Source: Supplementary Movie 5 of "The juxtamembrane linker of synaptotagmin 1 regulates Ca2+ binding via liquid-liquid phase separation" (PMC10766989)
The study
Syt1 is a calcium sensor for neurotransmitter release. The authors purify its cytoplasmic part, including the linker next to the membrane anchor, and test how the protein associates with itself in solution and in cells, and how it binds calcium.

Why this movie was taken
It is a photobleaching (FRAP) experiment on droplets of purified syt1 C2AB (residues 80–421) fused to monomeric superfolder GFP; there are no cells. Green is the GFP-tagged protein. In these experiments a circular region 1.6 µm across, inside a droplet, was bleached with a 488 nm laser for 500 ms. Imaging was by Airyscan confocal microscopy at room temperature, at a stated 15 frames per minute. Single panel; the printed label runs from "pre-bleach" to 500 s. The bar is probably 2 µm, as in the matching figure, but its length is not stated for the movie. Protein and PEG 8000 (crowding agent) concentrations are not stated for this movie.

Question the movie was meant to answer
How does the fluorescence of the droplet behave over time after part of it is bleached?

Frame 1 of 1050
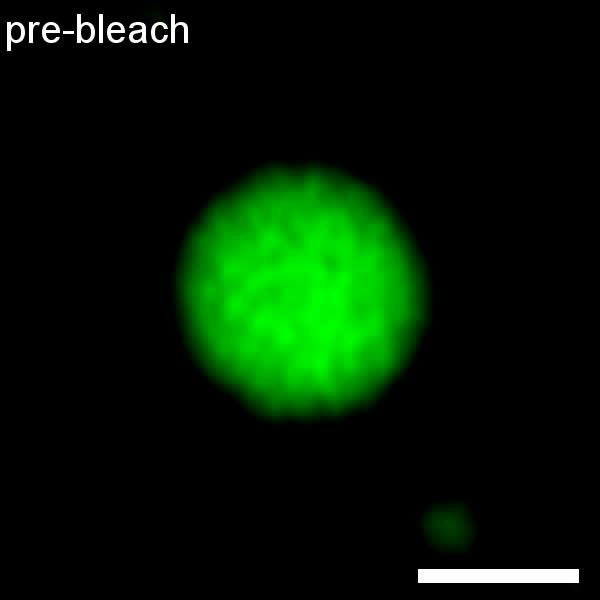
Purified syt1 C2AB has condensed out of dilute solution into a protein-rich droplet: the msfGFP signal fills a nearly circular body, while the surrounding solution is too dim to see at this display setting. If the bar is 2 µm, the droplet is about 3 µm across. The protein carries the charged juxtamembrane linker and the two calcium-binding C2 domains but lacks the membrane anchor, so its self-association here needs neither a vesicle nor a cell. Many weak contacts between molecules, probably involving the linker and helped by PEG crowding, would hold such a phase together while still letting molecules exchange partners.

The round outline fits a liquid shaped by surface tension, but a gel that set after rounding up would look the same. Bleaching tests this by destroying the GFP's fluorescence without removing the protein, so recovery requires intact molecules to move in from the unbleached part of the droplet or from solution. A 1.6 µm spot would cover about a quarter of this cross-section, so the unbleached reserve is limited.

Before bleaching, tagged protein is present throughout the droplet. Its fine mottling is probably noise and image processing rather than distinct clusters. A smaller, dimmer neighbour is probably another droplet, perhaps partly out of focus.

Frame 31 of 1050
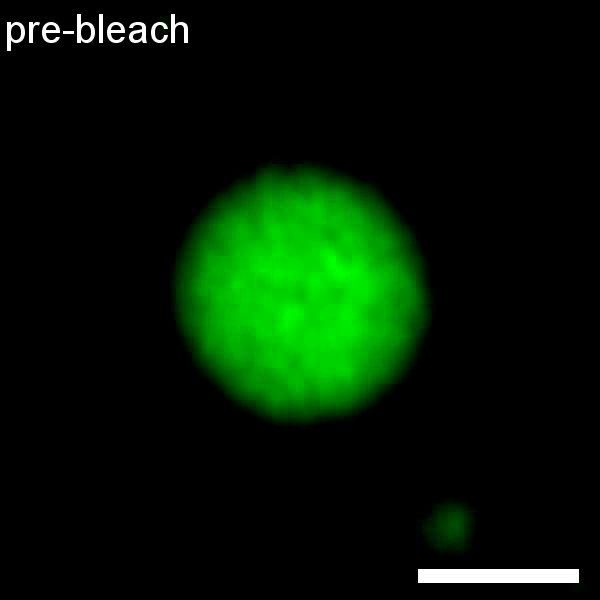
The droplet holds steady before the bleach: its outline, size and overall msfGFP signal stay essentially the same, so the protein shows no visible net gain or loss between the dense phase and the solution. That fits a condensate near equilibrium with its surroundings, though molecules could be exchanging constantly, since balanced traffic is invisible when every molecule is equally labelled. The smaller neighbour also stays separate, so nothing here tests whether droplets fuse.

The mottling changes pattern from image to image with no patch persisting, which supports the earlier reading of noise and argues against large, fixed clusters of syt1. It is not evidence of flow, because noise would reshuffle in the same way.

The steady signal also gives the baseline for the test: imaging light causes no obvious fading over this short stretch, so a sudden local loss could be assigned to the bleaching pulse.

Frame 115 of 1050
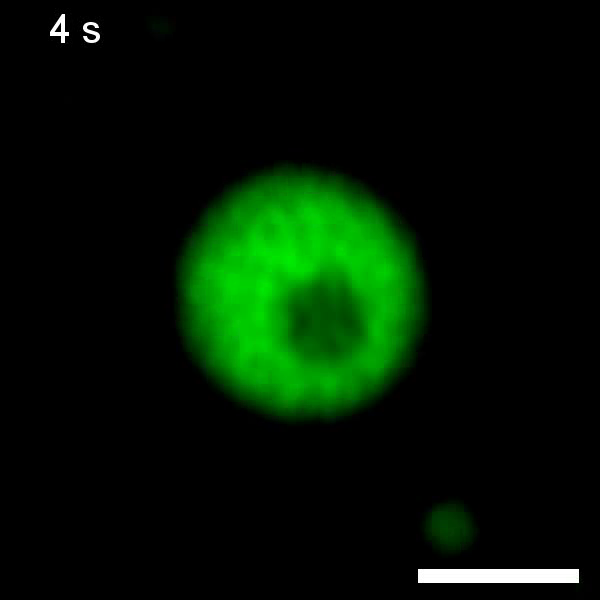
The bleaching pulse has destroyed most of the msfGFP fluorescence in an off-centre patch, leaving dark-tagged syt1 beside intact, fluorescent syt1 in one dense phase. The patch centre keeps a little over a third of its earlier signal, and a weaker loss extends to the nearer edge of the droplet, while the far half stays close to its starting brightness. The droplet keeps its outline and size, as expected if the laser removed fluorescence rather than protein.

At 4 s the patch still has a fairly distinct border, so the two populations have not mixed. A free protein of this size would cross such a distance in well under a second, so contacts within the condensate, and its crowding, must slow syt1 greatly. That fits either a viscous liquid or a gel; refilling will help separate them.

The patch's remaining signal could be incomplete bleaching, light from above or below the focal plane, or early entry of intact molecules. If the bar is 2 µm, the patch is about 1.1 µm wide at half depth, roughly a sixth of the cross-section and narrower than the stated 1.6 µm spot; the assumed bar length or that spot size may not apply here. The whole plane loses about an eighth of its signal.

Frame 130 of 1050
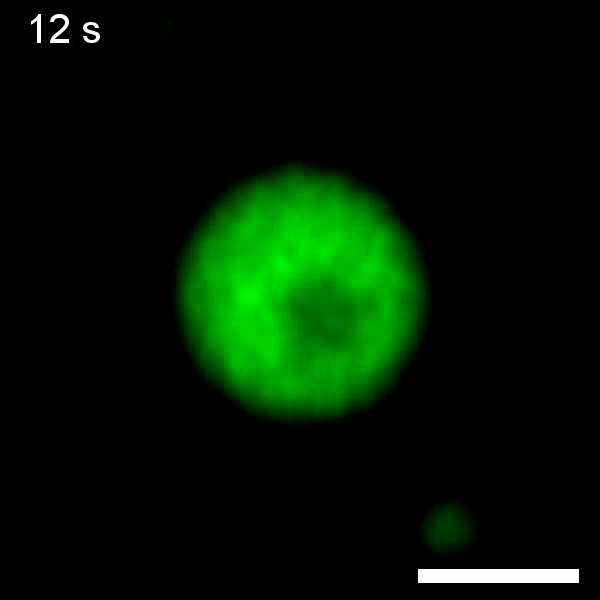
Intact syt1 is moving into the bleached region and bleached syt1 is presumably moving out, so molecules are trading places inside the condensate. Between 4 and 12 s the patch centre brightens from a little over a third to about half of its pre-bleach signal, while the droplet keeps its size and outline. The border blurs only slightly so far. Diffusion should widen it as refilling proceeds; spontaneous recovery of msfGFP fluorescence would brighten the patch without blurring it, and could contribute to this early rise. In other FRAP work such reversible switching of GFP has been mistaken for movement (PMC4169462).

Most of the supply probably comes from the neighbouring dense phase: the droplet's outer edge shows no bright rim, as fast entry from solution might produce.

If most of the rise is movement, contacts between syt1 molecules must break and re-form within seconds, which argues against a fully rigid gel. The patch is still clearly darker than its surroundings, however, so movement is slow, as in a very viscous liquid. Whether some syt1 is immobile depends on how far recovery goes.

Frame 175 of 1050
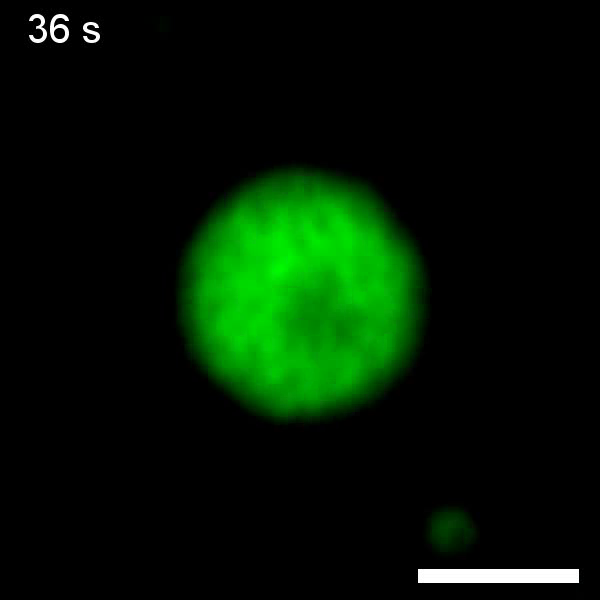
Syt1 keeps mixing inside the condensate: intact molecules continue to enter the bleached region while, presumably, bleached ones spread outward. Between 12 and 36 s the patch centre climbs from about a half to three fifths of its pre-bleach signal and its border blurs, so about two fifths of the loss has now been made good. The blurring is what movement predicts and spontaneous recovery of msfGFP does not. The patch fades in place without being carried around the droplet, which favours diffusion over internal flow or rotation.

The part of the droplet between the patch and the nearer edge is dimmer than the opposite side, but it was so at 4 s, so this is the fringe of the bleach rather than the result of spreading. That strip has not brightened relative to the far side by 36 s. Fast entry of intact protein from solution should have filled it first, so supply seems to come mainly from within the dense phase.

If the bar is 2 µm, this pace over about half a micrometre implies a diffusion coefficient of order 0.001–0.002 µm²/s, tens of thousands of times slower than free protein. Contacts must therefore be numerous but reversible. Recovery is still under way, so the remaining dip need not mean immobile syt1.

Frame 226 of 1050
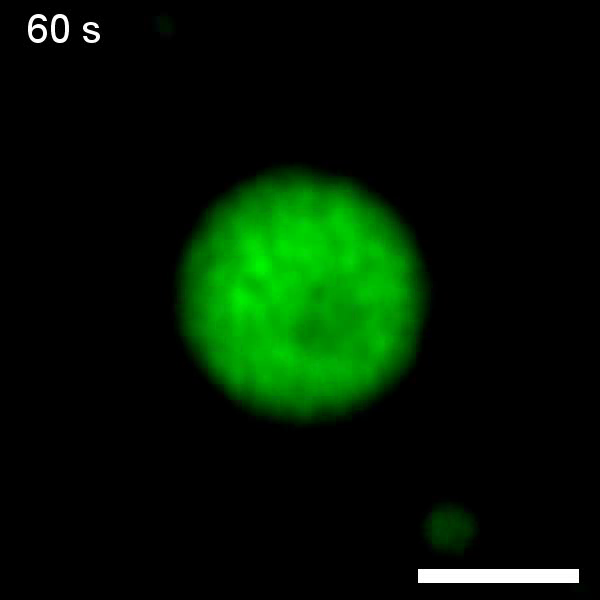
Syt1 is still mixing within the condensate, but the visible change is now slow: between 36 and 60 s the bleached region becomes only a little shallower. It is still about a third dimmer than the matching spot on the opposite side of the droplet, and a little under half of the signal lost to the pulse has returned.

Slowing is expected even if every molecule is mobile. Net entry of intact syt1 depends on how steep the concentration gradient is, and early exchange has blurred the patch's border. A slower or trapped subpopulation would also leave a lingering dip, so this interval cannot separate the two.

The useful endpoint is evenness rather than the original brightness. If little protein enters from solution, the bleached molecules stay and dilute the signal throughout the droplet. The small neighbour averages roughly a tenth below its pre-bleach signal, close to its flicker, so loss of msfGFP to imaging light is small at most so far, though its dim signal makes it a weak control.

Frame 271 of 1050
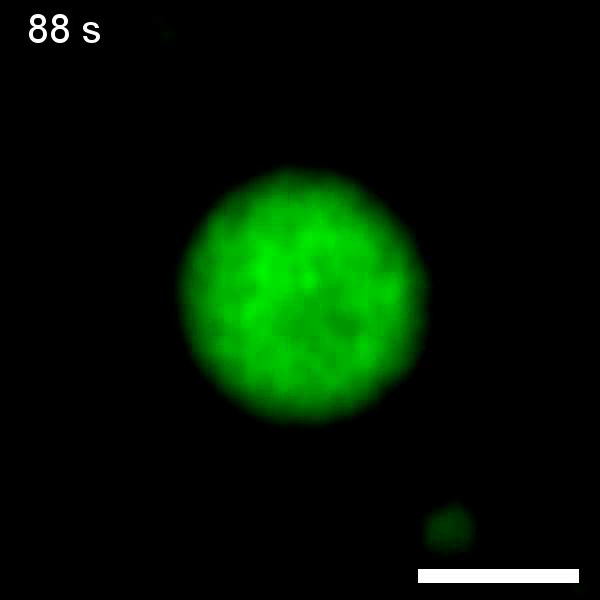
Syt1 exchange inside the condensate continues: between 60 and 88 s the bleached region goes from about a third to a little over a quarter dimmer than the matching spot opposite, a drift that flicker nearly hides from one image to the next. By about now half of the contrast left by the pulse has gone. The dip stays in the same place while the mottling around it reshuffles, so the droplet still shows no sign of internal flow carrying bleached molecules away.

This lingering unevenness does not require trapped syt1. With diffusion near 0.001 µm²/s, the slowest unevenness, from one side of a droplet 3 µm across to the other, should decay over about seven minutes, much longer than filling the patch from its border. The laser also probably bleached a column above and below the focal plane, leaving little intact protein to enter vertically. A slowly exchanging, more tightly bound fraction remains possible; a dip that stops shrinking over the following minutes would favour it.

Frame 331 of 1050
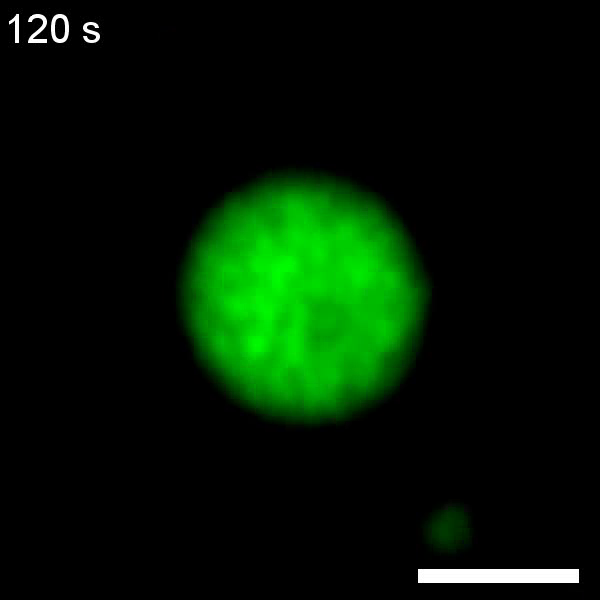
Syt1 keeps redistributing slowly between 88 and 120 s. The bleached site brightens to about three quarters of its pre-bleach signal, and remains about a quarter dimmer than the matching spot opposite, so bleached molecules still clearly outnumber their even share there. Flicker hides the gain between any two images, but over the whole interval it is steady, and the dip recurs in the same off-centre part of the condensate while the finer mottling reshuffles.

This persistence fits slow diffusion. At about 0.001 µm²/s, side-to-side unevenness in a droplet this size should shrink by less than a tenth in 32 s, so a deficit is still expected and no trapped syt1 is needed. A fraction held in longer-lived contacts would add to it and cannot be excluded. The earlier refilling already shows that much of the protein exchanges.

The droplet's outline changes by no more than about a hundredth, giving little sign of net protein gain or loss, and the dip's fixed position again argues against internal flow or rotation. The small neighbour now averages nearly a fifth below its pre-bleach signal.

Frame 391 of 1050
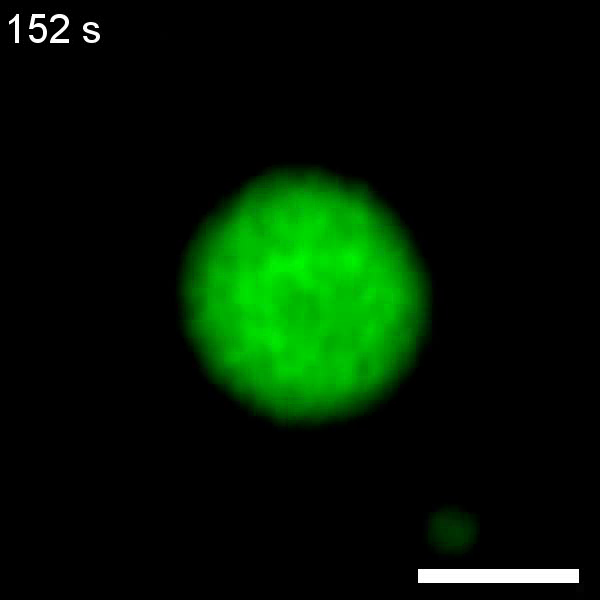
Bleached and intact syt1 are still unevenly spread across the condensate, although the mottling now hides it in single images. Between 120 and 152 s the bleached site averages about a fifth dimmer than the matching spot opposite, compared with about a quarter in the half-minute before, and it is the dimmer of the two in every image. Across the other axis of the droplet the two sides match, so the deficit belongs to the bleach.

The intact protein therefore continues to spread at the pace expected for diffusion near 0.001 µm²/s, if the bar is 2 µm. The deficit is becoming broad and shallow, as a closed droplet should show once the patch's border has blurred and only side-to-side unevenness is left. A fraction of syt1 in longer-lived contacts would also leave a deficit at the original site, so this interval cannot exclude one.

The droplet keeps its outline to within one or two per cent. The small neighbour has lost about a quarter of its pre-bleach signal, more than its flicker; slight focus drift or real loss of protein could explain that.

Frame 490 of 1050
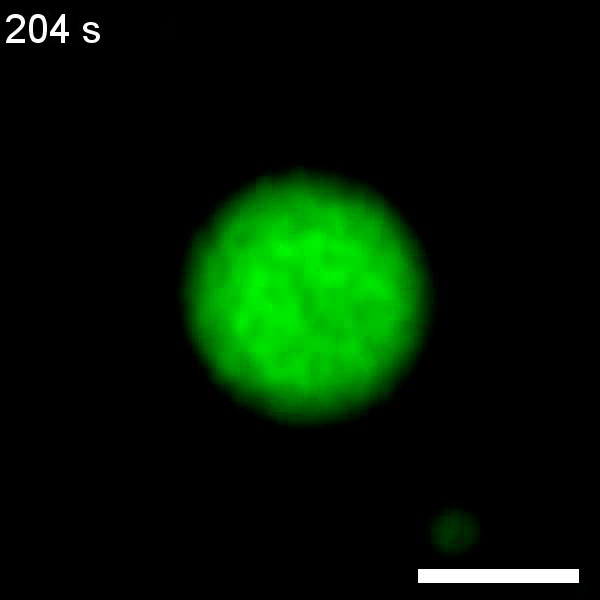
Syt1 in the condensate is still unevenly mixed. Between 160 and 204 s a broad deficit in intact protein persists at the bleached site, which averages about 18% dimmer than the matching spot opposite, while the finer mottling reshuffles around it. It can be hard to pick out at 204 s, but no image in the interval has the bleached site as the brighter of the two. It hardly shrinks here, by no more than the uncertainty of the average.

A lingering deficit still needs no trapped syt1. At about 0.001 µm²/s, with a 2 µm bar, side-to-side unevenness in a droplet this size would decay with a time constant near seven minutes, so a clear remnant is expected now. A fraction in longer-lived contacts would look similar. One hint in its favour is that the patch regained its first half faster than such slow diffusion predicts, which two rates of exchange, or some spontaneous recovery of msfGFP, could explain.

The droplet's outline is almost unchanged, which again suggests internal exchange without large net protein gain or loss.

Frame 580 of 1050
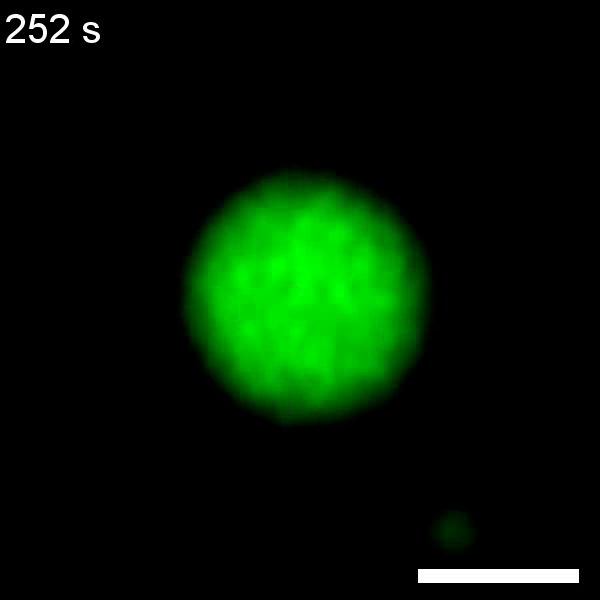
Syt1 continues to even out, but slowly: between 204 and 252 s the bleached site averages about 15% dimmer than the matching spot opposite, down from about 18%. By 244 and 252 s the deficit no longer stands out from the reshuffling mottling in a single image, yet it remains when the images are taken together. This is the pace expected for diffusion near 0.001 µm²/s, and a small fraction in longer-lived contacts remains possible.

The side away from the bleach is now about 5% brighter than before the pulse. Mixing with bleached molecules can only lower it, so something else is acting: slight focus drift, entry of intact protein from solution, or a small compaction of the dense phase. Brightness alone can therefore no longer be read as recovery, and the comparison between sides is the safer measure.

The large droplet's outline has narrowed by about 2% since before the bleach. The small neighbour has lost over a third of its signal and looks smaller; it dips further at 252 s, partly by flicker. Fading from imaging light should dim both droplets, so focus drift or loss of protein from the neighbour is more plausible.

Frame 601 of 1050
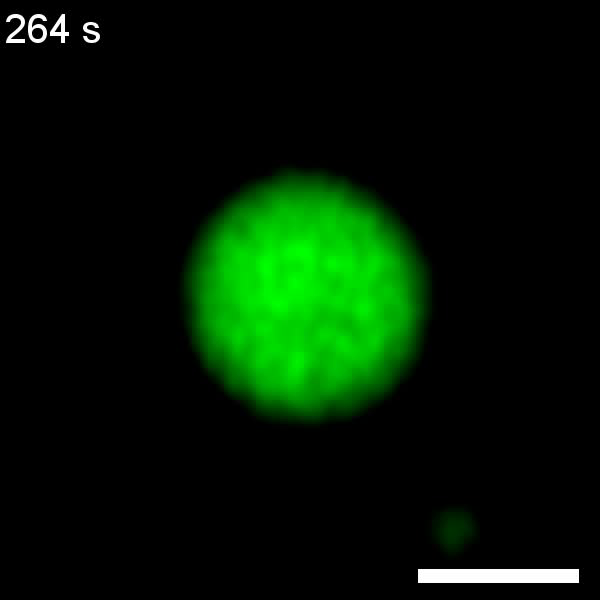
Syt1 shows no measurable further redistribution inside the condensate between 252 and 264 s. Small dim patches appear just off the droplet's centre at 256, 260 and 264 s, but their shape and position change between images, so they belong to the mottling. Beneath them the broad deficit remains: averaged over these images, the bleached site is about 16% dimmer than the matching spot opposite, no different from the preceding interval. Mixing is therefore still incomplete. The interval is too short to test it further: at about 0.001 µm²/s, the remaining unevenness would shrink by only about 3% of itself in 12 s.

The small neighbour is brighter at 264 s than at 252 s, so its sudden dip at 252 s was flicker. Its average signal is nevertheless a little over half of what it was before the bleach, so a slower decline underlies the flicker. Loss of protein from the neighbour or slight focus drift could cause it. The large droplet keeps its overall msfGFP signal within this interval.

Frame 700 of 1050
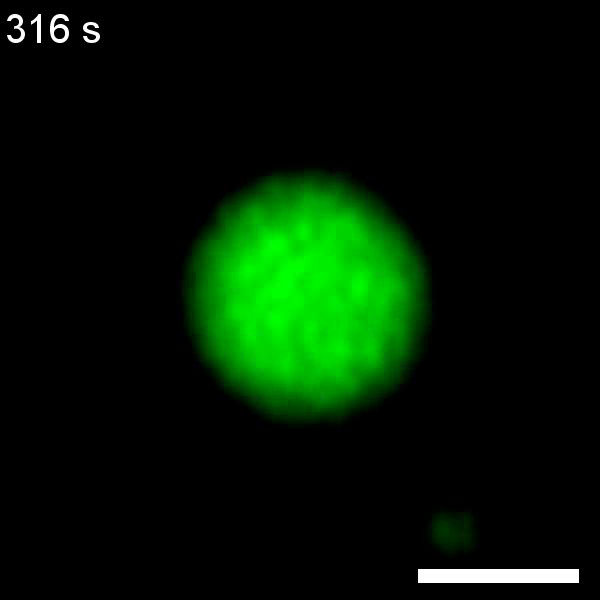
Syt1 looks evenly mixed in single images of the condensate, but it is not yet so. Between 264 and 316 s the bleached site still averages about 13% dimmer than the matching spot opposite, and is the dimmer in every image, while the two sides along the other axis match. The small dim patches that come and go are mottling on top of this shallow gradient. The deficit is slightly smaller than before, so exchange continues.

The remaining slope from one side to the other is the pattern that diffusion in a closed droplet erases last, so it needs no immobile protein. A minority of syt1, perhaps a tenth, held in contacts lasting many minutes would fit as well.

Evenness must be kept apart from brightness. The bleached site is back to about 93% of its pre-bleach signal, but the unbleached side exceeds its own by about 7%, which mixing cannot produce. Focus drift, compaction of the dense phase or entry of intact protein could raise both. The droplet's outline is about 2% narrower than before the bleach, and the small neighbour is at about three fifths of its original signal.

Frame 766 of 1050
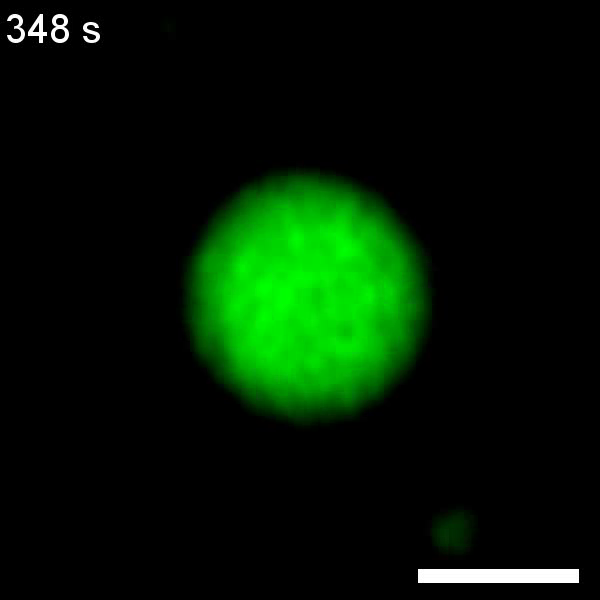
Syt1 remains slightly unevenly spread in the condensate between 316 and 348 s, with no change large enough to see. Small dim spots appear in different parts of the droplet and do not persist from one image to the next, so none marks a pocket of bleached protein. Taken together, however, the images still show the bleached side about 12% dimmer than the side opposite, close to the preceding interval.

That remaining slope is what still reports mobility: its decay, rather than the brightness of any spot, measures how fast molecules trade places. The decay is now so slow that half a minute cannot tell ongoing diffusion from a small fraction of syt1 held in place. If contacts were tightening and the condensate slowly hardening, the slope would persist, so a second bleach would be the clearer test.

The unbleached side stands about a tenth brighter than before the pulse, and the droplet's outline is about 3% narrower. The small neighbour is at about half of its original signal. Slight focus drift could produce all three, but a denser large droplet and a dissolving small one are not excluded.

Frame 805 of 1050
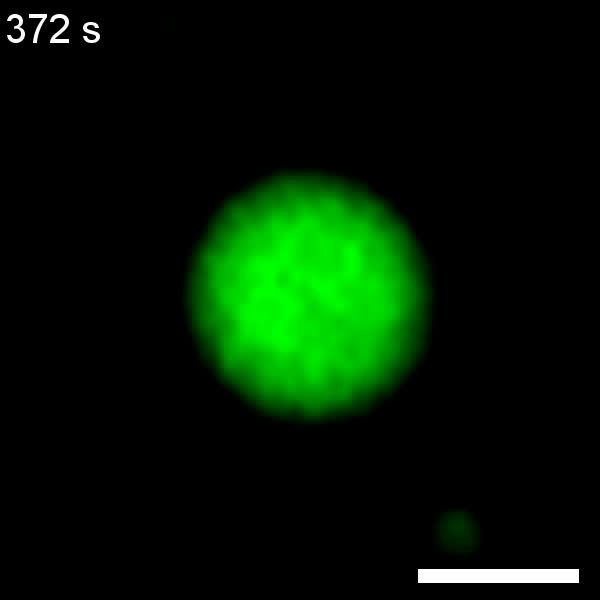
Syt1 shows no visible redistribution in the condensate between 348 and 372 s. Brighter and dimmer patches, including a brighter area to one side of the droplet's centre at 372 s, differ from one image to the next, so they do not show new clustering. Averaged over the interval, the bleached side is still about 11% dimmer than the opposite side, so a shallow remnant of the bleached population persists.

The small neighbour does not change clearly within this interval, but it holds only a little over half of the signal it had before the bleach. In other two-phase systems, small droplets tend to lose material through the solution to larger ones, because their more curved surface holds molecules less well. A shrinking neighbour beside a large droplet that has grown brighter would fit such transfer. The large droplet's outline has narrowed by a few per cent rather than widened, though, and both bodies have drifted sideways together by about a tenth of a micrometre. A sample that shifts sideways may also shift in focus, and that alone could dim a small droplet and narrow a large one.

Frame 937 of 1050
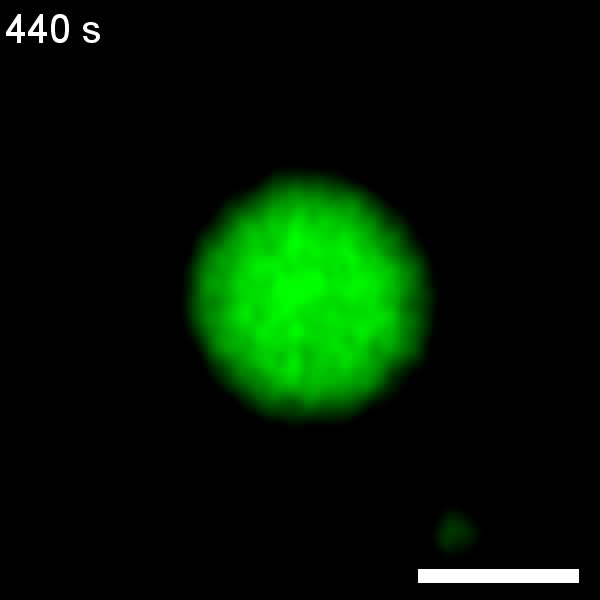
Syt1 shows no redistribution that the eye can follow between 372 and 440 s, and brighter and dimmer patches change place from image to image. Averaged over the interval, the bleached side is about 9% dimmer than the opposite side, slightly less than before, so exchange is probably still erasing the last unevenness. What remains is a broad slope across the droplet rather than a patch.

Diffusion near 0.001 µm²/s would leave about this much at this time, so one slowly exchanging population comes close to explaining the late course. It does less well with the faster early refilling, so a second, slower fraction of roughly a tenth of the syt1 is a reasonable alternative. The unbleached side partly reaches the top of the display range, which would make the true difference slightly larger.

The bleached site itself is now about as bright as before the pulse, but the rest of the droplet is brighter still, so this is not full recovery. The outline is about 3% narrower than at the start. The small neighbour, which dims at 408 s and partly returns, averages about half of its original signal.

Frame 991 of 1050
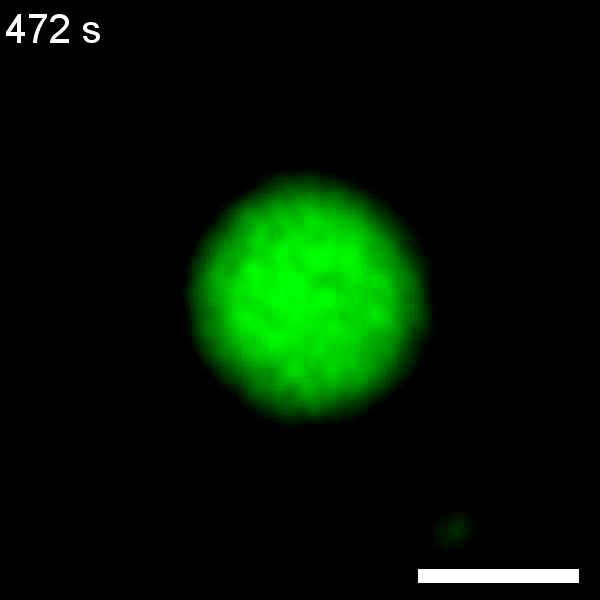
Syt1 shows no measurable redistribution in the condensate between 440 and 472 s. Brighter and dimmer patches, including a small dim one just off the droplet's centre at 472 s, change from image to image, so none marks a new cluster. The bleached side still averages about 8% dimmer than the opposite side, as in the preceding minute, so the last of the unevenness decays too slowly to follow over half a minute.

The small neighbour is fainter at 464 and 472 s than at 440 s, and averages about two fifths of its pre-bleach signal. Although it flickers, this continues a decline of several minutes. Slow dissolution would produce it; slight focus drift would too, affecting so small a body more than the large droplet. Loss of msfGFP to imaging light is a poor explanation, because the interior of the large droplet is brighter than before the bleach. That droplet stays round, but its visible outline is now 3–4% narrower than at the start, which focus drift, compaction or loss of protein could each explain.

